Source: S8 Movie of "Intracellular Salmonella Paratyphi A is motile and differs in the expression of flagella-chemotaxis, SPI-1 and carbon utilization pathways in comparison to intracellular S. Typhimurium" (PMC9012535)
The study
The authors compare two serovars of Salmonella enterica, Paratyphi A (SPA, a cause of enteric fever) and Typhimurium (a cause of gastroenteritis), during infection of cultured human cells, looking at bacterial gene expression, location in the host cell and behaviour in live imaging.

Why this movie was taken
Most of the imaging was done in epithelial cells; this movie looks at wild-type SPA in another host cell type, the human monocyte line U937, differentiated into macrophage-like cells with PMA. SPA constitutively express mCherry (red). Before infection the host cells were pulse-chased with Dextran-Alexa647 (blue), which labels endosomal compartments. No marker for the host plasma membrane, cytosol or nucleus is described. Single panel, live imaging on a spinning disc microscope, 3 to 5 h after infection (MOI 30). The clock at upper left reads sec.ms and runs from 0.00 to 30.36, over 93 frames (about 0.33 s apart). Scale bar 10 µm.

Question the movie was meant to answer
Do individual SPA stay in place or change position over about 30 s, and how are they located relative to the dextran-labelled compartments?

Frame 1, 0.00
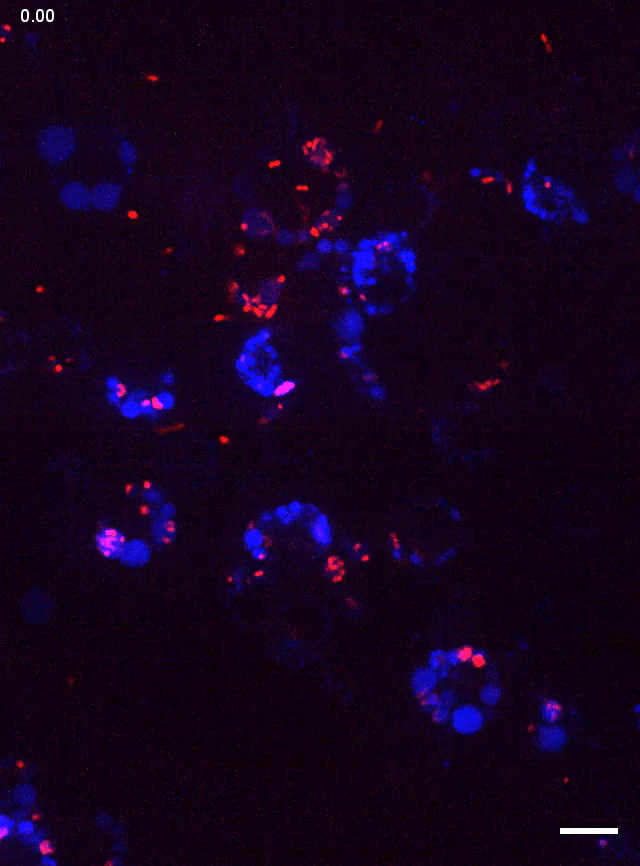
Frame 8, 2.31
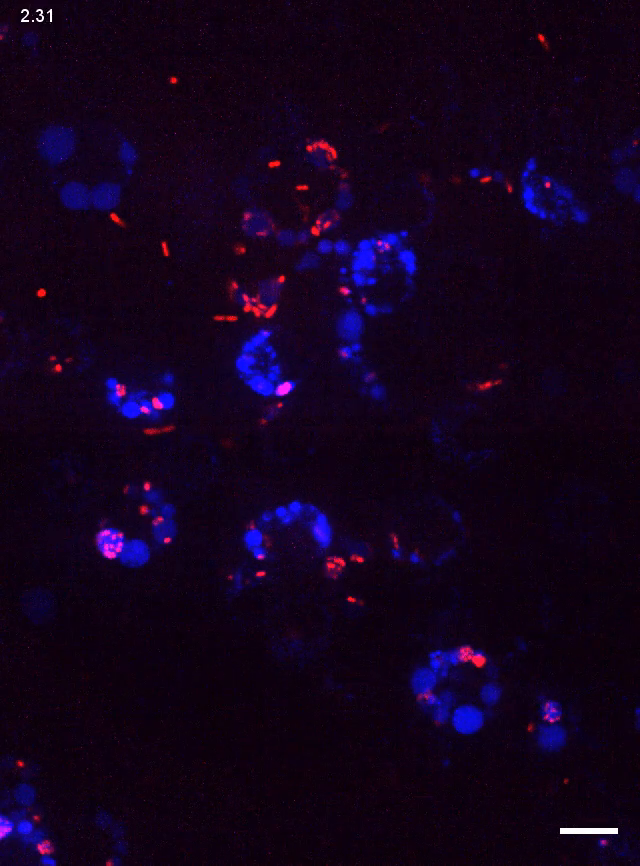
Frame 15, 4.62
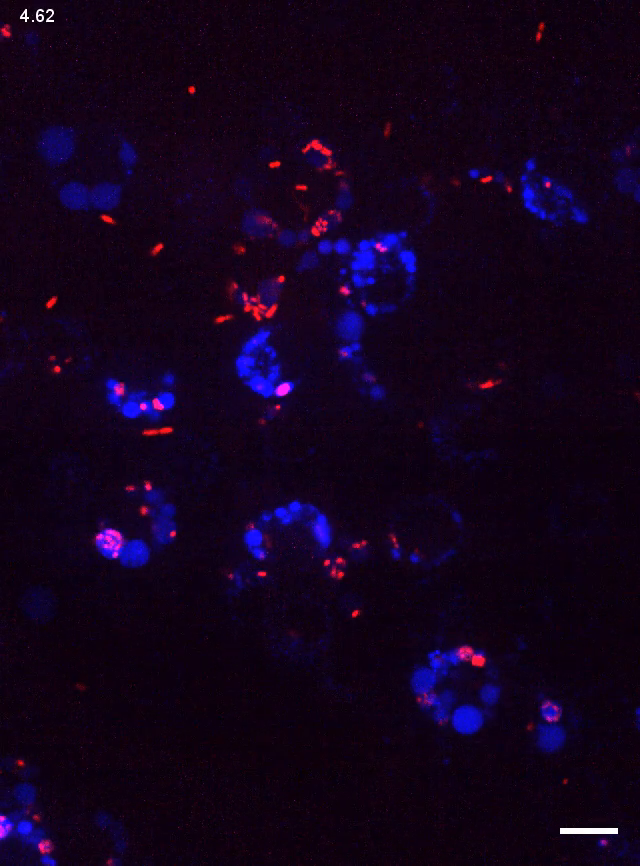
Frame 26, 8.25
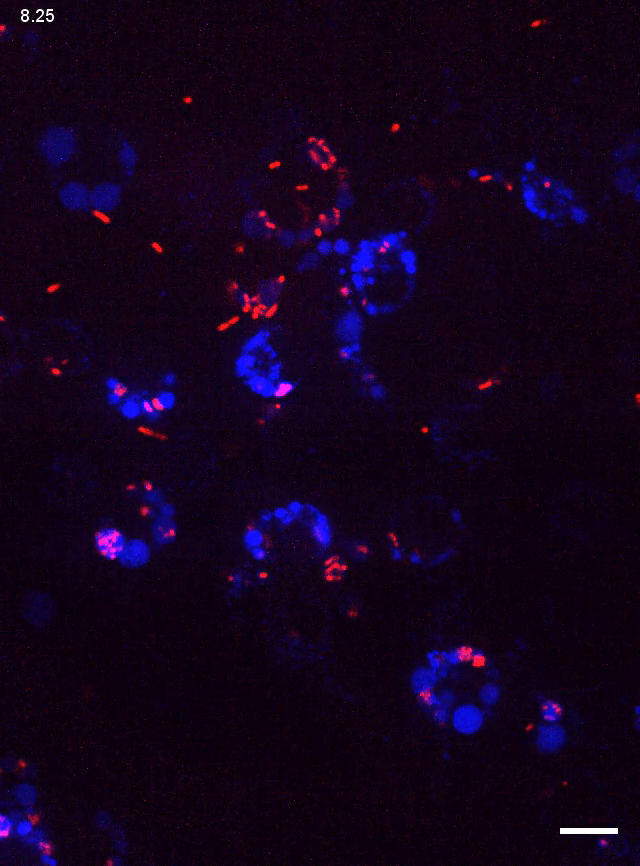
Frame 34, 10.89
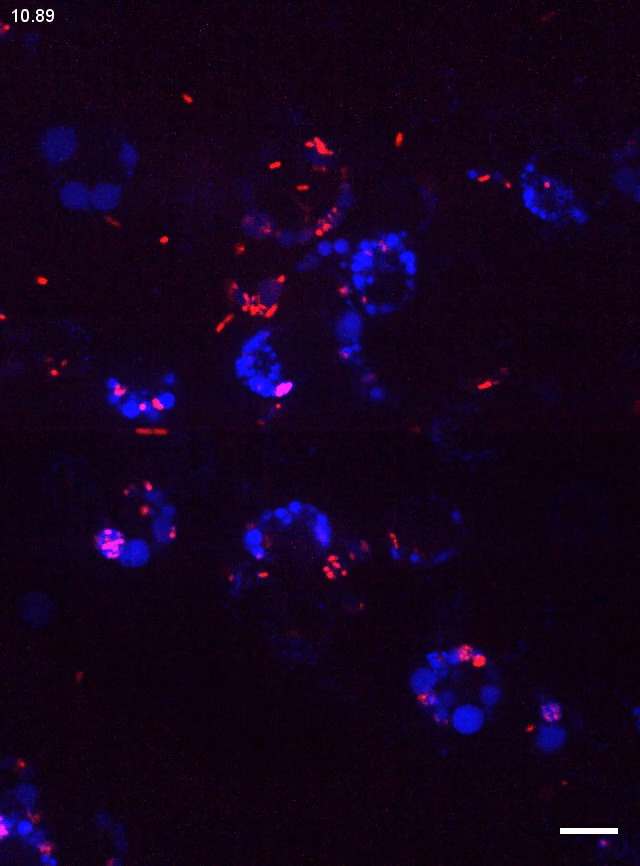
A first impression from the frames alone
Apparent reversal of motility: SPA confined in host compartments are lively while isolated, probably extracellular SPA only tumble passively. Isolated rods turn both ways, tip through focus and end only a few micrometres from where they began, in differing directions. Crowded vacuolar groups scramble within 0.33 s, although crowding should slow passive motion. Inference: the vacuole may protect flagellar function, for example from an antibiotic in the medium, or may preserve or induce motility. Alternatively, only motile bacteria were taken up. Location of the isolated rods is not proven.

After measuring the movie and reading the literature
Vacuole bacteria lively; isolated ones drift, probably antibiotic-killed
In one movie of infected macrophage-like cells, most of the lively groups of Salmonella inside vacuoles rearranged faster than passive drift would predict, while the isolated bacteria that could be tracked only drifted, most simply because the medium contained gentamicin to kill bacteria outside the cells.

What cannot be tested comes first. No antibiotic-free sample, viability dye, outside staining or flagellar mutant exists for these U937 cells, so the cause of the contrast is inferred.

The contrast is there. Isolated rods behave as passive particles: 5 of 5 long tracks have direction memory between -0.02 and 0.12, and the far-left rod's mean squared displacement rises almost linearly from 0.33 µm² at one frame to 13.5 µm² at thirty. Diffusion of about 0.25 µm²/s suits a 2 µm rod in watery fluid. Four tracks cross areas without dextran-ringed outlines, so they are probably extracellular, though no membrane marker proves it. No credible fast swimmer was found outside loaded cells.

Is vacuolar motion merely confined diffusion? Ten lively groups, picked by eye, had 11-49% of blob steps above 1.1 µm. The same pipeline gave 0-9% for simulated passive rods and 7.0% for real isolated rods, at most 11% for any one. Nine of ten exceed that maximum, one barely; eight of ten also decorrelate faster than passive simulations; seven of ten pass both. Against this, pairs of frames with a single blob show excess in only 1 of 4 sparse vacuoles, noise lowers the correlation measure, and raw correlations overlap the passive range. Active motion in most lively groups is likely, not proven. Several other bacteria were static: a clump, a trio and two lone rods over host cells.

Other movies support flagellar motility indirectly: wild-type and ssaR bacteria rearrange in HeLa, fliC and Typhimurium do not, and Caco-2 cells show long runs. None of four opened movies supplied an extracellular population.

The Methods give an ordinary explanation. After 25 minutes of infection cells were washed, treated with 100 µg/ml gentamicin to kill extracellular bacteria and kept in 10 µg/ml; imaging was at 3-5 h. Inactive bacteria outside and shielded ones inside are what this protocol is designed to produce. The paper already reports motility in U937 within spacious phagosomes; isolated rods are not mentioned in the passages read, and none of Figs 7, 8, 9 and 11 shows U937.

The first reader's antibiotic option is therefore the best supported. Induction by the vacuole, or uptake of only motile bacteria, is untested because the outside bacteria are not a valid live control. Imaging without gentamicin, with viability dye, outside staining and a fliC strain, would decide. What is left as new is a small measurement, so I score it low.

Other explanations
(1) A non-motile overnight inoculum with motility induced or kept inside the host, or selective uptake of motile bacteria: about 15%. For: overnight cultures were used for U937. Against: nothing here separates it from killing, and a killing agent was present. Could add to gentamicin.

(2) Vacuolar motion is passive or host-driven (confinement, focus flicker, stirring): about 12%. For: 3 of 10 groups fail one test; one-blob pairs show excess in 1 of 4; the blob pipeline inflates steps; raw correlation overlaps passive in several. Against: 9 of 10 groups exceed the highest isolated rod (11%) in the same pipeline, six of them at 18-49% while also passing the correlation test; wall drag, not modelled, would slow passive rods; nearby groups are static in the same frames. Host-driven stirring inside vacuoles was not tested.

(3) Isolated rods are intracellular but unlabelled: about 10%. For: no membrane or cytosol marker. Against: water-like diffusion, tracks outside visible outlines.

(4) Acquisition artefact: under 2%. Drift at most 0.2 px and static bodies stay at 0.98-0.99. A small rise in whole-frame difference around frames 59-64 is unexplained.

These are not exclusive, so the figures need not sum to 100%.

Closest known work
Nearest opened: PMC9012535 (source paper). Same: motile SPA within U937 vacuoles, and the gentamicin protocol. Left as new: only the measurement that isolated rods in the same field drift passively.

PMC12561990 (opened, passages): SPA in THP-1 with 100 µg/ml gentamicin 'to kill extracellular Salmonella'; motility and uptake by temperature. Same protection logic; no inside-versus-outside motility contrast in the passages read.

PMC8536744 (opened, passages): E. coli motility in microchannels with gentamicin; MIC 1.1-2.2 mg/L, below the 10 µg/ml maintained here. Different organism; no motility-loss figure in the passages read.

PMC5732358 (abstract only): gentamicin inhibits extracellular bacteria and only slowly penetrates host cells; Yersinia pestis.

PMC3174259 (abstract only): phagocytes recognise bacterial motility; supports selective uptake, in Pseudomonas.

PMC9728131 (abstract only): acid represses Salmonella flagella after entry; opposite to persistent motility in phagosomes.

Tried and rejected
Correlation alone was rejected: a first active simulation (v=10 µm/s) gave higher lag-1 correlation (0.62) than passive rods, and the static body 466_652 scored 0.31. Step size was therefore added. The blob pipeline was then checked on real isolated rods: it reports 7.0% large steps where centroid tracking reports 1.9%, so the bar was raised to 11% and the vacuolar claim cut to 7 of 10. The one-blob-only test had too few pairs (2-28) to decide. The unmasked count of 153 transients was replaced by a masked count of 2. The short tracks 'top390', 'bot85' and 'lowcres' were not used. S1 fliC was not accepted as a control for U937 vacuoles (HeLa). S4 gave no usable extracellular population.

